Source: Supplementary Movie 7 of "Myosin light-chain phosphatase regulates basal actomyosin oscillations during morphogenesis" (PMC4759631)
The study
The authors use live imaging of cultured Drosophila egg chambers, together with mathematical modelling, to study how the contractile network of actin and myosin on the basal side of the follicle cells is controlled. Follicle cells form the single-layered epithelium around the germline; their basal side faces outward.

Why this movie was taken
It is a control recording of F-actin in a living stage 10 egg chamber, with no mutation or drug named, made with one of several F-actin markers used in the study. The marker is Utrophin-GFP, which binds F-actin; the caption calls it green, but the frames supplied are greyscale, with brighter meaning more signal. Single panel, focused on the basal surface of the follicle cells. The methods give z-stacks of 11-12 slices (0.42 µm apart) every 30 s, with maximum projections used for measurement; it is not stated that this file follows exactly these settings. No clock or scale bar is visible in the two frames seen. The file was matched by caption and file order only. The tissue lies differently in the field in the first and last frames; the paper does not explain this.

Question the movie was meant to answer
How does the basal F-actin signal in individual follicle cells behave over time when reported by Utrophin-GFP?

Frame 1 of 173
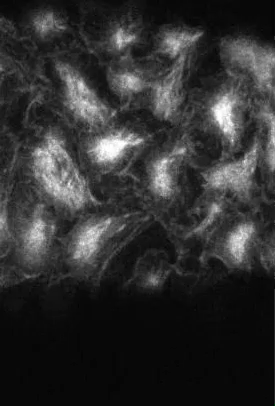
The follicle cells form a one-cell-thick sheet around the germline, and we are looking at their basal side, which in the living egg chamber faces the surrounding basement membrane. There each cell builds a contractile mat of actin filaments and myosin II. In other work on stages 9-10, these mats lie mainly across the egg chamber's long axis, and basal myosin rises and falls over several minutes, driven by Rho-ROCK signalling. The resulting tension, passed to the matrix through adhesions, helps the chamber elongate instead of simply swelling. Utrophin-GFP binds F-actin without reporting myosin directly, so this recording asks whether the filament network itself builds up and thins out cell by cell.

At this moment the cells hold very unequal amounts of basal F-actin. Some carry dense, compact patches near the middle of the basal surface; others have looser mats with visible, roughly parallel bundles, and dim regions between them hold only thin strands, some probably at cell borders. This mosaic fits neighbours caught at different phases of unsynchronised cycles, but one frame cannot show cycling. Uneven marker expression could also contribute, as could curvature lifting cells near the tissue edges out of focus. A signal that changes within the same cell would favour actin remodelling.

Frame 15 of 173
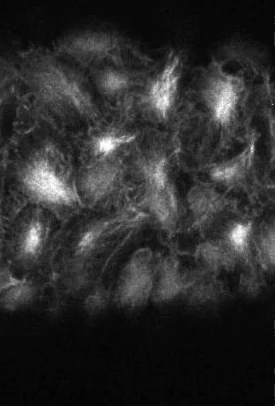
Individual follicle cells are remodelling their basal actin on separate schedules, so fixed differences in marker expression cannot explain the whole mosaic. The cell with the dense central patch draws it steadily into a smaller spot with a persistent tail, and the large mat beside it changes from open parallel bundles to a compact mass toward one end. Another mat above them thins and fades, while a neighbour's loose bundles become narrower and brighter. Opposite changes in nearby cells argue against bleaching or a uniform focus shift as the sole cause. Compaction probably reflects myosin pulling filaments together, and fading net disassembly or dispersal, but myosin is not visible here.

Late in the interval, several formerly dark cells, including the one next to the dense spot, gain a diffuse haze without clear bundles. This may be new mesh assembling, but its nearly simultaneous appearance, also along the tissue edges, leaves a focus or tissue-height change possible. No cell has yet completed a visible cycle.

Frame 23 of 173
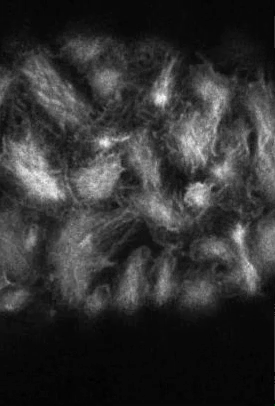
Several follicle cells are now building new contractile mats while neighbours lose theirs. The haze noted earlier was probably real assembly: the upper-left cell, whose mat had thinned to a narrow streak by frame 12, again carries a broad mat of parallel bundles by 22-23, and next to the dense spot the haze becomes a textured mat. The largest gain is in the lower-left cell, where mesh appears below a thinned patch at about frame 16 and fills a wide fan by 21. A nearly empty cell below the bright patch at upper right fills with diffuse mesh within about three frames, then gains aligned bundles. A rounder patch below it brightens as it shrinks, so filaments are probably being gathered as well as added.

Meanwhile the dense spot and the small compact patch at lower left fade, and the upper-right patch loosens and dims. Such opposite trends beside one another argue further against a shared focus change.

Together, different cells suggest a sequence: diffuse mesh, bundling or compaction, then dispersal. Fading after compaction would fit disassembly once myosin activity falls, though myosin is not seen. The upper-left cell has rebuilt a thinned mat, but no cell has yet gone from empty through dense and back to empty.

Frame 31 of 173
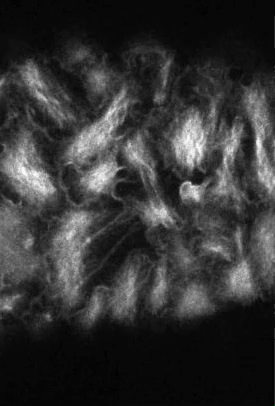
The cell that had drawn its actin into a dense spot now rebuilds a full contractile mat, the clearest sign yet that one cell can repeat assembly. As the spot fades, a faint mesh forms around and above it and thickens within about four frames into a bright band of parallel bundles. The new bundles span far more of the cell than the spot did, so fresh polymerisation or recruitment is likelier than simple loosening of the old patch. If the spot and band share one cell, as their overlap suggests, this cell has gone from dense through sparse to dense again.

Neighbours are elsewhere in the sequence. The mat just below contracts, leaving curved strands across a cleared zone, perhaps filaments still anchored at borders or adhesions. The rounded patch shrinks further into a compact mass with a sharp rim, while the mat above it brightens and aligns as the adjoining upper-right patch disperses. Gaps darken as mats brighten, so sharper focus may contribute, but it cannot create a new mat in one cell.

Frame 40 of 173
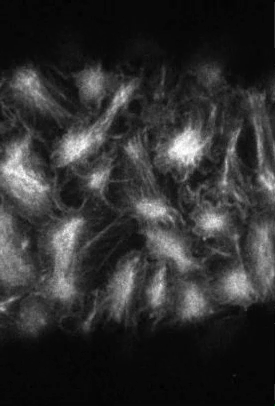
The follicle cells are moving through compaction and loss, and the cell that rebuilt its mat is now contracting again. Its broad band of parallel bundles gathers into a dense mass at one end with a narrowing tail, much like its earlier spot. If this is one cell, as assumed before, its actin has been compacted twice.

The rounded patch with the sharp rim brightened as it shrank; it now dissolves over about six frames, leaving wavy strands. Their curl probably means slack filaments after tension fell, though tension is not measured. The mat below the rebuilt band shrinks to a small spot, while thin curved strands persist around its cleared area.

Beside the dissolving patch, diffuse mesh condenses into a new compact patch, and a dim area toward the tissue centre fills into a broad mat. The upper-right mat tightens and brightens, with strands radiating from its edge. Filament gathering and new assembly could both contribute to this gain.

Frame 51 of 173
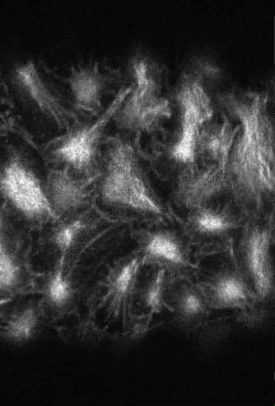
Some follicle cells now start a fresh round of assembly where an earlier mat had been lost, strengthening the case for repeated cycles. The cell whose mat shrank to a small spot loses that spot, then diffuse mesh fills its cleared zone. Similar mesh appears among the wavy strands left by the dissolved rounded patch. In both, new filaments probably form or are recruited before bundles organise.

Assembly can also overlap with an older contraction: diffuse mesh appears above the bright upper-right patch and thickens into a band joined to it, while the patch narrows. Because the mesh starts away from the patch, new assembly is likelier than simple spreading, although a neighbouring cell could contribute. A broad triangular mat fills in near the tissue centre, and the right-hand bundles widen into a large sheet.

Elsewhere, compaction dominates. One elongated lower-left mat thins at its middle into two foci linked by a strand, so contraction need not converge on one point; uneven adhesion or local disassembly could explain this.

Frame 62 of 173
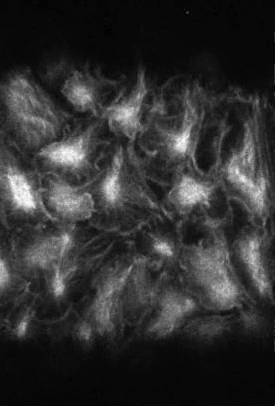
Assembly and compaction keep running in parallel in different follicle cells. The mesh that formed among the wavy strands above a small dense spot gathers into a bright, compact mat over about six frames. If this is the cell whose rounded patch dissolved earlier, it has gone from dense through sparse to dense again. The spot below it meanwhile shrinks and almost disappears.

The triangular mat near the centre draws into a narrow mass along one side, leaving thin strands toward its far corner. The large right-hand sheet thickens into a bent, dense band beside cleared zones edged by filaments. Such one-sided gathering probably reflects uneven anchorage or local myosin pull, neither visible here.

In the last few frames, several lower cells spread diffuse mesh beyond their compact patches or strands, suggesting new filament assembly before the old contractile structure has gone. Their near-simultaneous filling could reflect local coordination, although a tissue-height change may contribute. The upper-left cell also widens its narrow bundles into a broad mat.

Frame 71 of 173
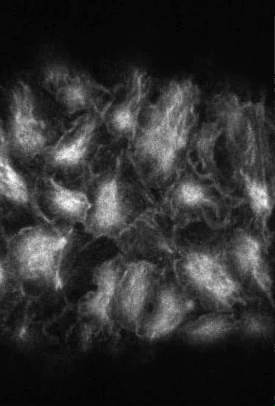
Several follicle cells reload their basal surface with actin before the previous compact structure has gone. The upper-right patch loses its sharp focus as mesh spreads around it within about three frames; by now it is a broad mat with bundles aligned toward the tissue edge. The narrowed triangular mat likewise widens and extends at its lower end. Because the mats gain area without a comparable loss of brightness, new polymerisation or recruitment probably adds to any relaxation of the old network.

The earlier haze in the lower cells becomes three separate dense mats with dark boundaries, making a passing tissue-height change less likely. The mesh beside the two lower-left foci also thickens, leaving the foci at its edge.

Meanwhile the upper-left mat gathers toward one end and the right-hand band shrinks to a compact patch, with faint mesh appearing above it late. The small central spot fades before mesh fills its cleared surroundings, so reassembly can either overlap with an old contraction or follow its loss.

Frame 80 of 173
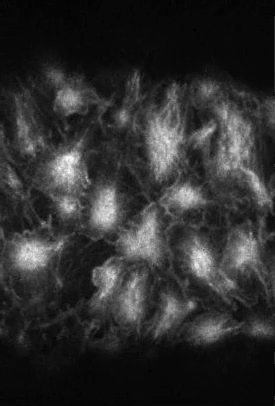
A nearly empty central follicle cell now assembles a full basal actin network, giving the clearest view yet of how fast loading can be. Diffuse mesh fills its whole angular outline within two frames, where only thin strands had been, then brightens and draws into a triangular mat over the next several. Mesh appearing across the area before it gathers suggests widespread filament assembly or recruitment, with contraction following. The right-hand cells likewise develop a broad, bundled mat from the faint mesh seen earlier.

The upper-left compact wedge first tightens, then gains a skirt of mesh on its lower side and becomes a larger bright mat, another reload over an old contraction. Just below it, the neighbouring patch steadily shrinks to a small dim spot. Such opposite behaviour again points to separate control in each cell.

Elsewhere, compaction is slower: the large lower-left mat gathers into a dense mass, and the lower-right mat narrows to a focus with a trailing strand. The left-edge mat fades without first condensing noticeably here, so disassembly or dispersal probably dominates there.

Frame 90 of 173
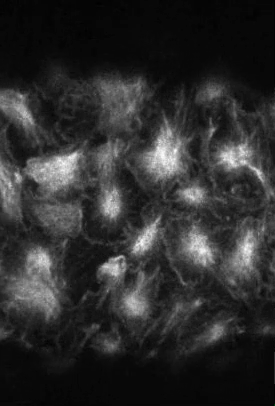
One follicle cell now completes the sequence from mat to loss to new mat in a clearly traceable place. The dim spot below the upper-left wedge fades over about five frames, then fine mesh spreads across the cell and sharpens into a polygonal mat ending abruptly at one border. The filaments probably assemble across much of the basal cortex rather than unspooling from the spot, which was nearly gone first.

The lower-left cell reloads differently: mesh thickens beside its dense mass, which dims but persists, although the mesh could belong to a neighbour.

Contraction dominates elsewhere. The triangular mat that loaded quickly last interval narrows into a slim rod, and the broad right-hand mat collapses within about five frames into a compact patch with radiating strands, probably filaments still anchored as myosin gathers the rest. Along the upper edge, one patch disperses while diffuse mesh fills the area beside it, again showing that neighbours are out of phase.

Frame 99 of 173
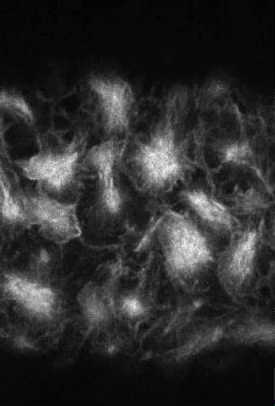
The central follicle cell that filled from nearly empty now loses its actin again, the clearest empty-to-dense-to-nearly-empty sequence so far. Its rod thins to a faint strand over about nine frames, some 28 frames after loading began near frame 71. If frames were 30 s apart, as in the study's methods, that would be about 14 minutes for one round, roughly twice the 7-minute period reported for basal myosin (PMC5865161); either this cell is slow or the frames here are closer together. Fading without spreading suggests filament disassembly rather than relaxation.

Its right-hand neighbour reloads: mesh extends from the compact patch from about frame 91 and becomes a broad angular mat with one sharp side, probably a cell border. The small patch above it grows obliquely into a band of parallel bundles. Both gain area while staying bright, so filaments are probably added beyond any relaxation of old bundles.

At lower left, the old upper focus nearly vanishes while the newer mesh below condenses into a dense mass, replacing the earlier contractile structure. The upper-edge mat also narrows and brightens, whereas the right-hand patch with radiating strands fades and faint mesh appears late in the cleared area below it.

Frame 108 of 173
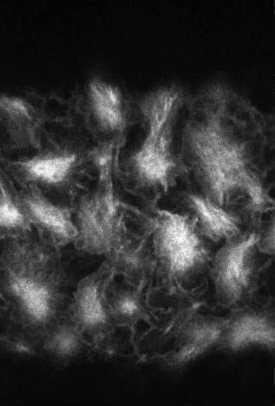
The right-hand follicle cell now rebuilds a broad actin mat after its earlier contraction, giving another mat-compaction-remnant-mat sequence if the same cell is followed. Diffuse mesh spreads around its faded patch from about frame 102, engulfs it by 105 and shows parallel bundles by 107-108. This second loading starts roughly 28 frames after the first, near frame 75. Because mesh arises across the surroundings, new assembly or recruitment is likelier than unspooling of the small patch.

The cell with the elongated double-ended patch reloads too: mesh fills its rounded, cleared area within about three frames, fanning from the lower end while the link above thins. It stays dim, so loading strength or speed differs between cells.

Contraction continues nearby. The polygonal mat withdraws from its sharp border into an oblique rod, probably as peripheral anchorage or local actin is lost. The upper-middle mat sheds its skirt and gathers into a mass, while its bundled tail toward the tissue edge brightens, perhaps because that end remains anchored.

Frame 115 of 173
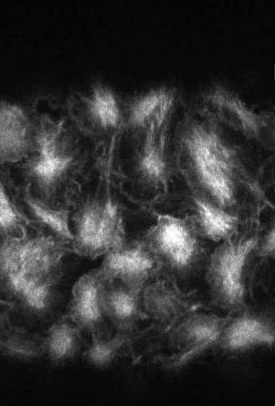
The double-ended follicle cell shows that late loading can be slow rather than weak: its dim lower mesh brightens over these seven frames into a compact, bundled mat. Its upper link thins to one or two fine strands, probably filaments left under tension or still anchored at the far end.

Just below and to its right, beyond the lower end of the central cell's faded rod, actin loads faster. Haze at about frame 109 becomes a transverse band by 111 and a bright mat by 113; this could be the central cell reloading or a neighbour. At lower left, mesh fills the cleared area above the dense mass by about frame 110 and is a broad textured mat by 114-115, while the mass dims. Faint mesh also appears later in a cleared area lower down.

The upper-middle cell redistributes its actin: the lower mass shrinks to a spot while the bundles at the tissue edge widen and brighten. Separate local loss and assembly could explain this, as could filament transport. The upper-left wedge sprouts strands above and below as its core shrinks, suggesting loosening with some new assembly. Meanwhile the reloaded right-hand mat condenses into a dense, aligned mass, and the oblique rod thins and dims.

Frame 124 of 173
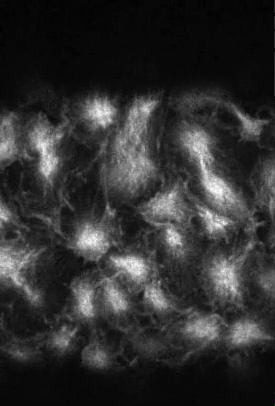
The upper-middle follicle cell reloads across its cleared area, joining its shrunken spot to the bundles at the tissue edge. Diffuse mesh surrounds the spot by frame 119, spreads mainly to one side, and becomes a broad, continuous mat by 123-124. This favours new assembly or recruitment over transport of the old lower mass toward the edge.

Near the centre, a dark area fills from faint mesh at 117 into a bright triangular mat, while the patch below shrinks to a spot. A persistent strand, perhaps a cell border, separates them, so these are probably neighbours in opposite phases, though two domains of one cell remain possible.

The dense right-hand mat narrows at its middle into two masses joined by a bright bridge, another case of contraction toward more than one focus. The double-ended cell's reloaded mat rounds up, and the faint lower mesh condenses into a compact patch. The oblique rod meanwhile dwindles to thin strands, consistent with continued net filament loss.

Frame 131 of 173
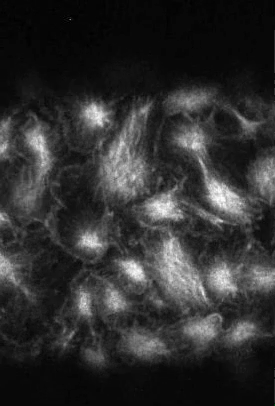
A central follicle cell reloads almost its whole basal surface from a shrunken contractile spot. Faint mesh appears beyond the spot at frame 125, reaches across the cleared area by 126-127, and becomes a broad mat of parallel bundles by 130-131, ending at a sharp bright edge that is probably a cell border. Mesh precedes bundles again, so filaments are probably assembled or recruited first and aligned as tension rises. The triangular mat above meanwhile tightens and brightens, which strengthens the view that these are two neighbours in opposite phases.

Other cells also reload: haze near the lower tissue edge condenses into a mat, a band thickens along the upper edge, and the upper-left patch gains a bundled extension from about frame 129.

The two-lobed right-hand mat keeps separating as its bridge thins; its lower lobe brightens while the upper one loosens and dims, so its halves are not changing together. The left-central patch shrinks toward one end, leaving curved strands around its cleared area, probably border or still-anchored filaments.

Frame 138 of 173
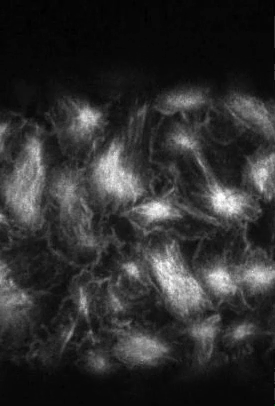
The left-central follicle cell reloads from the side opposite its old contraction. As its compact spot fades, faint mesh appears across the cleared area by about frames 133-135, then thickens and extends back toward the spot by 138. Because the first mesh is well separated from the spot, local filament assembly is likelier than spreading of the old patch. The upper-left cell instead reloads alongside its contractile core: its dim lower extension fills and evens out into one broad, bundled mat by 135. At the upper-right tissue edge, mesh likewise replaces a branched strand with a broad mat.

Contraction continues nearby. The upper-middle mat tightens and brightens into a bent mass, while its tail toward the tissue edge thins to a few separate strands, probably filaments still anchored there. The mat that filled the central cell also narrows and brightens, about seven frames after loading. The two-lobed mat's lower lobe rounds up while its upper lobe and bridge dwindle, and several small lower-left patches fade, consistent with net filament loss after compaction.

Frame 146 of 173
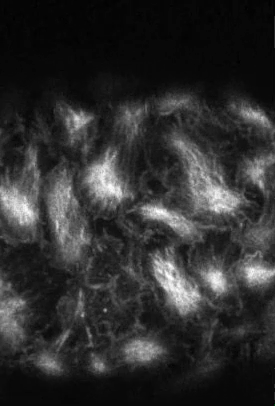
The two-lobed right-hand follicle cell reloads along the link between its contractile foci. The thin bridge frays by frame 141, faint mesh fills in beside it by 142-143, and by 145-146 a broad triangular mat of bundles rejoins both ends. This makes it likelier that the lobes belonged to one cell. Because the added actin lies between and beside foci that were not spreading, new filaments probably assembled there, perhaps on surviving strands.

The left-central mesh follows the usual order: it evens out into a smooth oval by 141-142 and shows lengthwise bundles by 145. The small central patch instead reloads to one side, with mesh below and to its right thickening into an oblique band as the old core narrows.

Contraction runs alongside. The upper-left mat gathers into its lower end over about eight frames, leaving a thin bundled tail. The upper-middle mass shrinks slightly while haze gathers at its tissue-edge end, possibly early reloading. Two lower-right patches fade almost completely, consistent with filament disassembly.

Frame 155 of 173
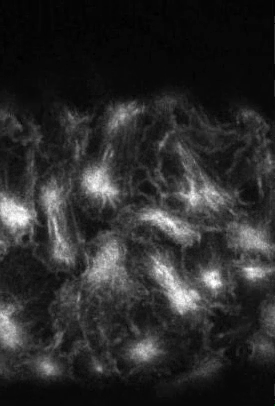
A nearly empty follicle cell below the upper-middle one reloads without a visible contractile core to spread from. Only thin strands occupy it at first; a rounded haze appears by frame 149, broadens into a fan by 151-153 and brightens into a mat with one fairly sharp side by 155. Actin probably assembles or is recruited across the cortex, with bundling only beginning. The dim right-edge mesh also becomes a broad mat as the patch below it thins.

The reloaded two-lobed cell is already losing its mat. Rather than drawing into one dense mass, the mat thins and splits into separate bundles meeting near its lower end, so filament loss probably accompanies any contraction. The left-central oval narrows into a cable with brighter ends, again suggesting two points of anchorage.

The upper-middle mass compacts while its tissue-edge haze becomes a bright, bundled patch, supporting the early reloading suspected before. These opposite changes within what appears to be one cell suggest control of actin below the whole-cell scale.

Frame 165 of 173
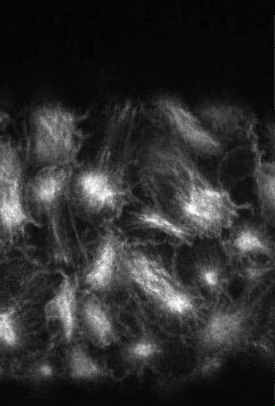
Several lower follicle cells start new contractile mats together, and the cell that loaded last interval is already contracting. Two faint hazes below its fan appear by frame 157, brighten into separate mats by 160 and narrow with a dark gap between them, so assembly again precedes gathering. The fan meanwhile loses its lower skirt and tightens into a short rod within about ten frames of forming. Mats also form from haze near the upper-left and upper-right tissue edges; the latter develops oblique bundles.

The two-lobed right-hand cell, whose mat had split into bundles, now gathers them into one dense, rounded mass by 160-163, with fresh mesh appearing above it by 165. The central oblique mat widens at its upper end into parallel bundles while its lower end stays dense, another reload over an old contraction.

The left-central cable thins along its length and keeps a compact upper patch. Fine strands with brighter tips still reach its old lower end at 160-163, so the lower attachment probably holds while most of the actin there is lost. The upper-middle cell's tissue-edge patch fades to strands while its main mass persists, so that local reloading was brief.

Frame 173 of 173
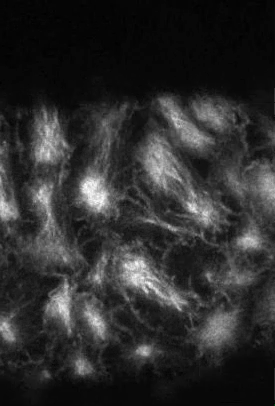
The fan-shaped follicle cell finishes a full round of assembly and loss: its short rod fades to faint strands by frame 173, about 25 frames after loading began. That is close to the roughly 28 frames of the earlier empty-to-empty case.

Other cells shift their actin from one end to the other. In the two-lobed right-hand cell, mesh above the dense mass brightens by frames 168-169 into a bundled mat, while the mass shrinks. The central oblique mat likewise becomes densest at its upper end as its lower end thins. Local assembly and local loss probably combine here, though sliding of filaments could contribute.

The left-central cell reloads along the strands that had stayed attached at its lower end, spreading into a broad fan there while its upper patch narrows; surviving strands may template the new mat. Mesh also spreads beside the fading small spot and brightens at the upper-right edge. Basal F-actin thus keeps cycling, irregularly and out of phase between cells; the myosin drive remains inferred.

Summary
The follicle cells repeatedly build, contract and partly dismantle actin mats on their basal surface, each cell largely on its own schedule. The usual sequence began with diffuse Utrophin-GFP mesh across a cleared area. The mesh brightened and formed parallel bundles, then gathered into a patch, rod or paired foci, which faded or was reloaded. Loading took about 2-8 frames. A central cell went from nearly empty through dense to nearly empty between about frames 71 and 99, and a fan-shaped cell did so between about 148 and 173. Many cells did not empty first: new mesh appeared around or beside an old contractile core. Dense mats cover between about a fifth and two-fifths of the central tissue throughout, so the tissue as a whole never emptied or filled. In other work, ROCK and myosin phosphatase set basal myosin pulses of about 7 minutes, and these persist when contraction is blocked (PMC5865161); in this study's control carrying both markers, local F-actin and myosin signals rise and fall almost together. Myosin is not seen here.

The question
Basal F-actin rises and falls repeatedly within individual cells, irregularly and mostly out of phase with neighbours. The best evidence is the central cell at 71-99, the right-hand cell that loads near 75 and again near 103, and the fan at 148-173. Measured at sites following the tissue, peaks lie a median of about 39 frames apart (middle half 31-55), without a sharp common period. The central area loads near 32, 71, 108 and 148, although borders do not prove that all four belong to one cell. Signals about one cell width apart are barely correlated (about 0.1), and farther apart not at all. Mean signal falls by only about 5%, which, with opposite changes in adjacent cells, argues against bleaching or focus as the main cause. Minutes are unsafe: at 30 s per frame, 39 frames would be about 19 minutes, whereas the same kind of measure gives only 10-17 frames in three other control movies, so this file is probably sampled more often than every 30 s. Compaction also brightens a patch, so brightness alone does not measure total F-actin.

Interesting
1. Diffuse mesh precedes bundles and often arises away from the old core (frames 80, 131, 138). This could mean cortex-wide nucleation, with tension aligning filaments afterwards. I am fairly sure of the order, unsure of the mechanism. Test: image F-actin with myosin and a ROCK sensor, then acutely inhibit formins, Arp2/3 or ROCK.

2. One end of an apparent cell can lose actin while the other gains it (upper-middle cell, 115 and 155; two-lobed cell, 173). Control may therefore act below the whole-cell scale. Confidence is moderate, since some borders are uncertain. Test: add a membrane marker and activate Rho optogenetically at one end.

3. Several lower cells load nearly together (12-20, 62-71 and 157-160), possibly through mechanical or signalling coupling. Confidence is low: neighbours are barely correlated over the whole movie, so any coupling is local or occasional, and chance or tissue-height changes could explain it. Test: measure phase correlations per segmented cell against shuffled data, then ablate or optogenetically contract one cell and watch its neighbours.

